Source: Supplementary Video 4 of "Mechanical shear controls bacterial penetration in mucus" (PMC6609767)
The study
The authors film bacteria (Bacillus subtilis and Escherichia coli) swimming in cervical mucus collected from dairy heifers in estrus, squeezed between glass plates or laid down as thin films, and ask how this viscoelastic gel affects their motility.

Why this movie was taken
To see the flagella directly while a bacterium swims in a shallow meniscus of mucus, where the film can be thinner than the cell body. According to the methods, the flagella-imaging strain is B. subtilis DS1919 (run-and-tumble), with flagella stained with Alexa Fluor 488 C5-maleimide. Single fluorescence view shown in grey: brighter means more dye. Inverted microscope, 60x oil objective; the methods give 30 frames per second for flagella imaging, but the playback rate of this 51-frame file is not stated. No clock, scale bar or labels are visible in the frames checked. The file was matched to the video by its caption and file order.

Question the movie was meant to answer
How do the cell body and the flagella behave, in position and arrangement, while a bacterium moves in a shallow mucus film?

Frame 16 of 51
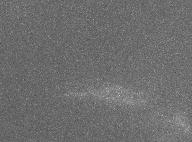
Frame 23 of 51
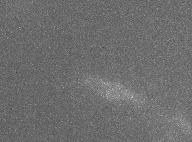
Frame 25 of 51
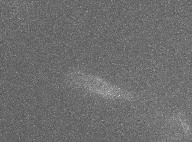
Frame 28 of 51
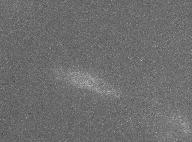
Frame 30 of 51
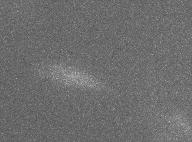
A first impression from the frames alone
The signal shortens quickly at the stall and lengthens slowly during the retreat, which begins while the signal is still compact. Seen: between about frames 18 and 21 the rear end draws in while the front end hardly moves, so the visible length falls by roughly a third. During the retreat the leading end moves back faster than the trailing end, and the length recovers gradually, with most of the regain by about frames 30-37. Backward motion already shows at frames 22-23, when no long tail is present. Inference: the bundle may collapse onto the body in a few frames, yet the cell can be pushed by short or body-hugging filaments while a new bundle is still being drawn out. That order, thrust first and extended bundle later, is not explained in the notes. Pitching of the rod out of the focal plane would also shorten and brighten the signal.

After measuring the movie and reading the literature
Bacterial tail vanishes quickly; slow regrowth not seen
In one dye-labelled Bacillus that stalls in thin mucus, the trailing flagellar signal draws in within a few frames, as the authors already showed, and the retreat then shows a small, quick rebound in length rather than the claimed slow lengthening.

A bacterium with flagella all over its body can leave a dead end by shifting its flagella to the other end. This movie shows one stained Bacillus subtilis doing so in thin mucus: one cell, one reversal. There is no body marker and no second focal plane, so the cause of any length change cannot be tested.

The fast half of the finding is real. The signal along the cell axis falls from about 92 px in frames 16-18 to 76 px in frames 20-22, with three backgrounds and at other thresholds. Rigid templates with real noise do not produce that drop. The rear end advances 20 px in two frames; the front moves about 5 px. The authors already present this: Fig. S1 matches frames 18-20 by eye, 0.033 s apart, described as the bundle bending out of plane while the cell stays in place.

The slow half is not there. Length rebounds to 83 px by frames 23-25 and then stays flat or falls; the slopes over frames 22-36 are -0.55, -0.49 and -0.03 px/frame with errors near 0.17. The leading end outruns the trailing end only in frames 21-24.

The retreat does start compact. The core is moving back at full speed by frame 22, when length is 75 px. I first argued that this is also the normal forward look. A better background refutes that: frames 7-9 measure at least 82-83 px and are cut by the image edge. So the stall is shorter than the approach, and a lag of one or two frames between thrust and re-extension stays possible. It rests on about 7 px in one event, and a compact signal does not prove that no bundle is present.

Rearrangement of filaments around the body is my preferred reading, at about 60%. The dye total does not drop while the tail fades, but the test is weak: the loss between frames 18 and 20 is 1.7k against a scatter of 0.93k. Whole-cell tilt remains a rival. In movie 3 only 3 flagged segments, on 2 tracks, reverse with little rotation; all 3 keep their body length, too few to exclude tilt.

Flips of filaments from one end to the other in jammed cells are described in E. coli swarmers (PMC7326100) and in Salmonella and E. coli in agar or liquid crystal (PMC5703839). The confirmed part is in the source paper. What is left is a possible sub-0.1 s order of events in one cell, which this movie cannot settle.

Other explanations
(1) Thrust before an extended bundle (the first reader), about 20%. For: full retreat speed at frame 22 with length 75 px, and 81-85 px only in frames 23-25. Against: the lag is 1-2 frames, the gain about 7 px against a single-frame template scatter of 2.4-3.7 px, and there is no gradual extension afterwards. A compact signal does not show that a bundle is absent.
(2) Tilt or wobble of the whole cell in depth, about 15%. It would shorten the signal at constant dye with a higher peak, as seen. Against: a distinct thin tail goes while the front holds. The movie 3 control is weak: 3 of 3 low-rotation segments show no shortening, but one of the other 8 gives 0.93, and most of those rotate strongly.
(3) Threshold, noise or background artefact for the shortening, about 2%: it survives three backgrounds and three thresholds and template injection. For the late-retreat slope and the early forward length, background does matter.
(4) The longest signal (frames 13-18) is partly a transient stretch, with the rear tip near x=40 in frames 11-14. With better backgrounds the contrast to frames 7-9 is 83 to 94 px and edge-limited, so undecided.

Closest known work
Nearest: PMC6609767 (opened), same movie; Fig. S1 shows the collapse and Fig. 8B the switch of side. Left as new: only a length trace of one event and a possible 1-2 frame lag.
PMC7326100 (opened in passages): jammed non-switching E. coli; filaments roll from tail to head with the body nearly in place, then re-bundle as the cell leaves, about 0.6-0.9 s. Same kind of flip; single filaments seen; there bundling comes with or before departure.
PMC5703839 (opened in passages): Salmonella and E. coli in agar and liquid crystal; filaments flip across the body without rotating, attributed to hook locking at a motor switch. Same outcome, different cause.
The source paper's ref. 36 on reversal at an obstacle was searched for, not found and not read.

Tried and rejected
Rejected: my own claim that forward frames 7-9 are as compact as the stall (75 px; now 82-83 px or more); my claim of a definite decline during retreat (one of three backgrounds gives zero slope); and 'dye moves rather than vanishes' as shown (test too weak). Brightening: Gaussian-fit sums rose about 11% from frame 18 to 22, about 4% by another sum, not claimed. The Gaussian fit alone agrees on the shape: long-axis sigma 24.6-27.1 px in frames 14-18, 18.3 in 21, 21.4 in 24, 17.4 in 36. In the original background, frames 37-38 rise again to 80-82 px, but there the left end meets the image edge. Movie 3 segments as 11 independent controls: rejected, 7 tracks with 8 of 11 rotating by 34-83 degrees between frames at some point. Side note: retreat is slower than approach (5.1 against 7.6 px/frame, about 17 degrees off line), unlike Fig. 4; one cell.

